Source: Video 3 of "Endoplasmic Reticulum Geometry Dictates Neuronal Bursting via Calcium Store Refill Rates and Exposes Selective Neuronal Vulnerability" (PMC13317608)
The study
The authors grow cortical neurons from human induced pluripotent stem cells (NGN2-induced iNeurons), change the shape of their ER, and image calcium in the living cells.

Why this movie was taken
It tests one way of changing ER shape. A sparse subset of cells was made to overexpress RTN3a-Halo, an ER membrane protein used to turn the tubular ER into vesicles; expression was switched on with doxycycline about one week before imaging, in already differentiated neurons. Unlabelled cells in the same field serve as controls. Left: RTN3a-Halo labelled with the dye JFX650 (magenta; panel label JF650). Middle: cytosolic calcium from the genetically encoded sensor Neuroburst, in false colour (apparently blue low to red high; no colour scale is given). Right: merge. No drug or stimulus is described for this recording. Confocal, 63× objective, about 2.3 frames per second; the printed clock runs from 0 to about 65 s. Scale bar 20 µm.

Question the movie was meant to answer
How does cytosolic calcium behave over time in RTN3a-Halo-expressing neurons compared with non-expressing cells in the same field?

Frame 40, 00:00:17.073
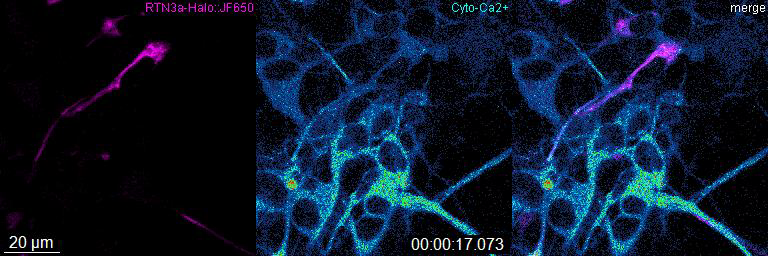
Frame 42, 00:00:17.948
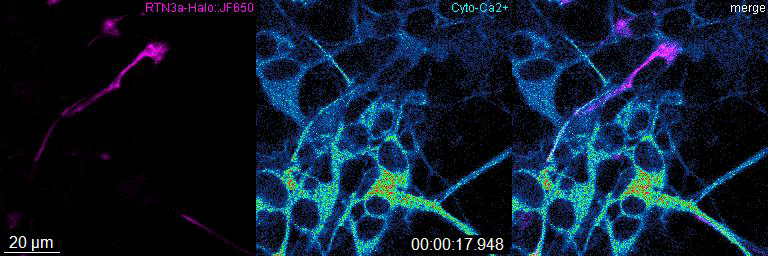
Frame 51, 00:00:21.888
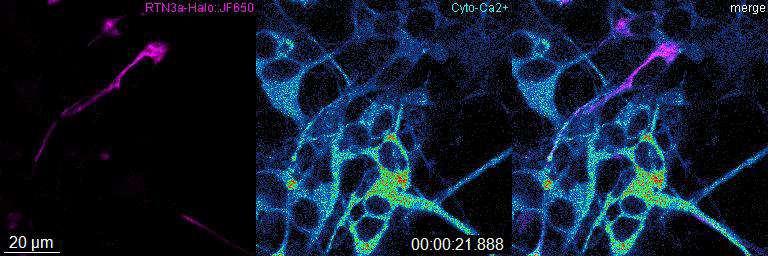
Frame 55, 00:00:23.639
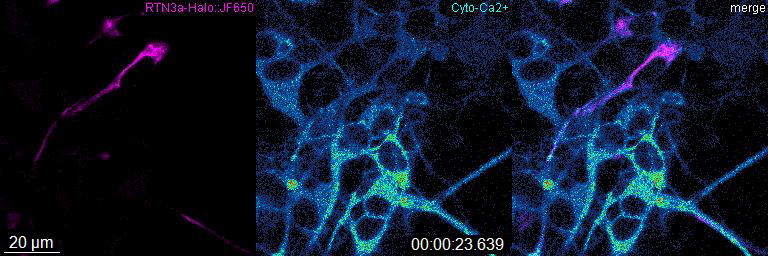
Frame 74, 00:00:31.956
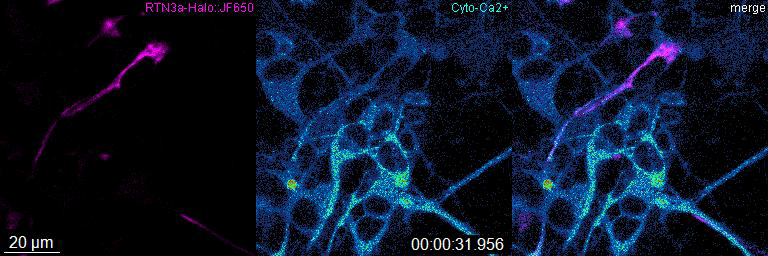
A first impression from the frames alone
Two RTN3a-expressing cell bodies stay flat through three complete bursts that recruit their neighbours. Seen: Neuroburst in both labelled cell bodies shows no clear rise around frames 42-56, 83-98 and 124-141. The notes put the change at about 2-6%. The unlabelled upper-left soma rests at a similar displayed level and gains about half. RTN3a-Halo label stays steady, so the cells do not simply leave focus. Inference: the labelled neurons may not be driven, may not fire, or may fire with a strongly blunted calcium signal. These are different biologies that this recording cannot separate. ER shape is not resolved, and only two cell bodies are seen.

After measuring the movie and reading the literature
RTN3a cell bodies stay quiet during neighbours' bursts
Two of two nerve cell bodies strongly making extra RTN3a show almost no calcium rise during three bursts that light up their neighbours, which is the result this movie was published to show.

Missing tests come first. The movie has no voltage recording, no Halo-only control for bursting and no proof that the sensor works in the two labelled cells. It cannot show why they are quiet, and ER shape is not visible in it.

What is seen is clear. Cultured human neurons in this field share slow calcium waves. In 3 of 3 complete waves, 2 of 2 strongly RTN3a-labelled cell bodies rise by less than 5%. Rings of cytoplasm around 16 unlabelled nuclei all rise by at least 15%, and 12 of 16 by at least 20%. A neighbouring unlabelled cell at similar resting brightness rises 44-46%. The field does not drift, and the resting signal in the labelled cells is not label leaking into the calcium channel.

Several measurements soften the picture. The main soma's 3-4% rise is locked to the waves, although nearby haze rises by a similar amount. A dimly labelled third cell gives 5-11%. The second cell's label brightens over time. A round unlabelled body is flat and a few unlabelled profiles are weak, some of them near the labelled cells. Label-positive distal neurites rise by up to 64%. Beside the dendrite that signal belongs to an almost unlabelled fibre; farther on the two cannot be separated. I give a truly active labelled neurite under a silent soma 0.08.

No other movie opened repeats this exact experiment. A different ER-disrupting protein gives a similar picture in Video 4: 28 of 29 strongly labelled objects quiet, against 6 of 25 unlabelled. With abundant RTN3a, Video 5 loses its shared waves (correlation 0.85 to 0.04).

The paper already reports this: labelled neurons inactive, neighbours firing, citing this video, with about four flat RTN3a traces plotted. It also stimulated RTN3a neurons electrically. They do respond, but with declining peaks. Together with slow refill and near-normal stores, this favours failure to sustain bursts. Since stimulated cells can respond, missing drive in these two silent cells remains a live rival at 0.25.

Verdict: real, in line with two other movies, and already the headline use of this recording. The first reader's caution about cause was right. Nothing about the cell-body silence is new.

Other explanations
1. Cells not driven or not firing: about 0.25, and may coexist with slow refill. For: weak unlabelled rings lie in the same region (2 of the 4 weakest), and the movie has no measure of drive. Against: a bursting fibre runs beside the labelled dendrite, though contact is not proof of synapse; the paper says most cells in the well were checked for bursts before expression was switched on, but not these cells.
2. Sensor unresponsive, saturated or masked: about 0.07. Resting level is similar to a bursting cell, is mid-scale and is not label bleed-through. RTN3a neurons respond with Cal-520 and GCaMP8, but no test of Neuroburst in these cells exists.
3. Harm from overexpression or viral load, unrelated to ER shape: about 0.15. The paper reports no significant excess death (n=3 wells) and no ER stress with RTN3a. Against the cause claim: the Sec61b and KDEL overexpression controls that I found in the text were used for viability, not bursting.
4. Chance with two cells: about 0.1. About four flat RTN3a traces in Figure 2G and 28 of 29 objects in Video 4 lower it.
5. Focus, drift or display artefact: below 0.03.
Rivals overlap, so these do not sum to one.

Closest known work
Nearest opened: PMC13317608, the source. Same movie, same observation, proposed mechanism. Left as new for the cell-body silence: nothing.
Next nearest opened (selected passages): PMC10072275. Loss of Drosophila Rtnl1 lowers evoked presynaptic cytosolic, ER and mitochondrial calcium signals. Same theme; differs in loss rather than excess of a reticulon, fly terminals, and a cause in fewer STIM-mediated ER-plasma membrane contacts.
Not opened, abstracts only: PMC6876568 (excess reticulon fragments ER in fly and COS-7), PMC5021524 (high Rtn4a fragments ER), PMC5327485 (atlastin changes store-operated entry in PC-12 cells).

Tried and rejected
Standard colour maps did not fit the display. Drift, repeated frames and loss of label were rejected as causes. Label bleed-through as the source of the resting signal was rejected. 'Completely flat' was rejected for the main soma: its rise is burst-locked, though haze-sized. 'Label stays steady' was rejected for the second cell. 'Every unlabelled structure bursts' was rejected. A calcium gradient along the labelled dendrite was rejected as a finding, because the signal lies about 5 px to the side. Timing at 0.44 s per frame could not separate the bundled neurite from neighbours; half-rise times in the soma trace are noise. One upper-left ROI lay partly off the cell and was replaced by that at (25,95). Automatic segmentation of Video 3 merged neighbouring cells into single objects (one of 11,276 px), so hand-placed rings were used for its count.

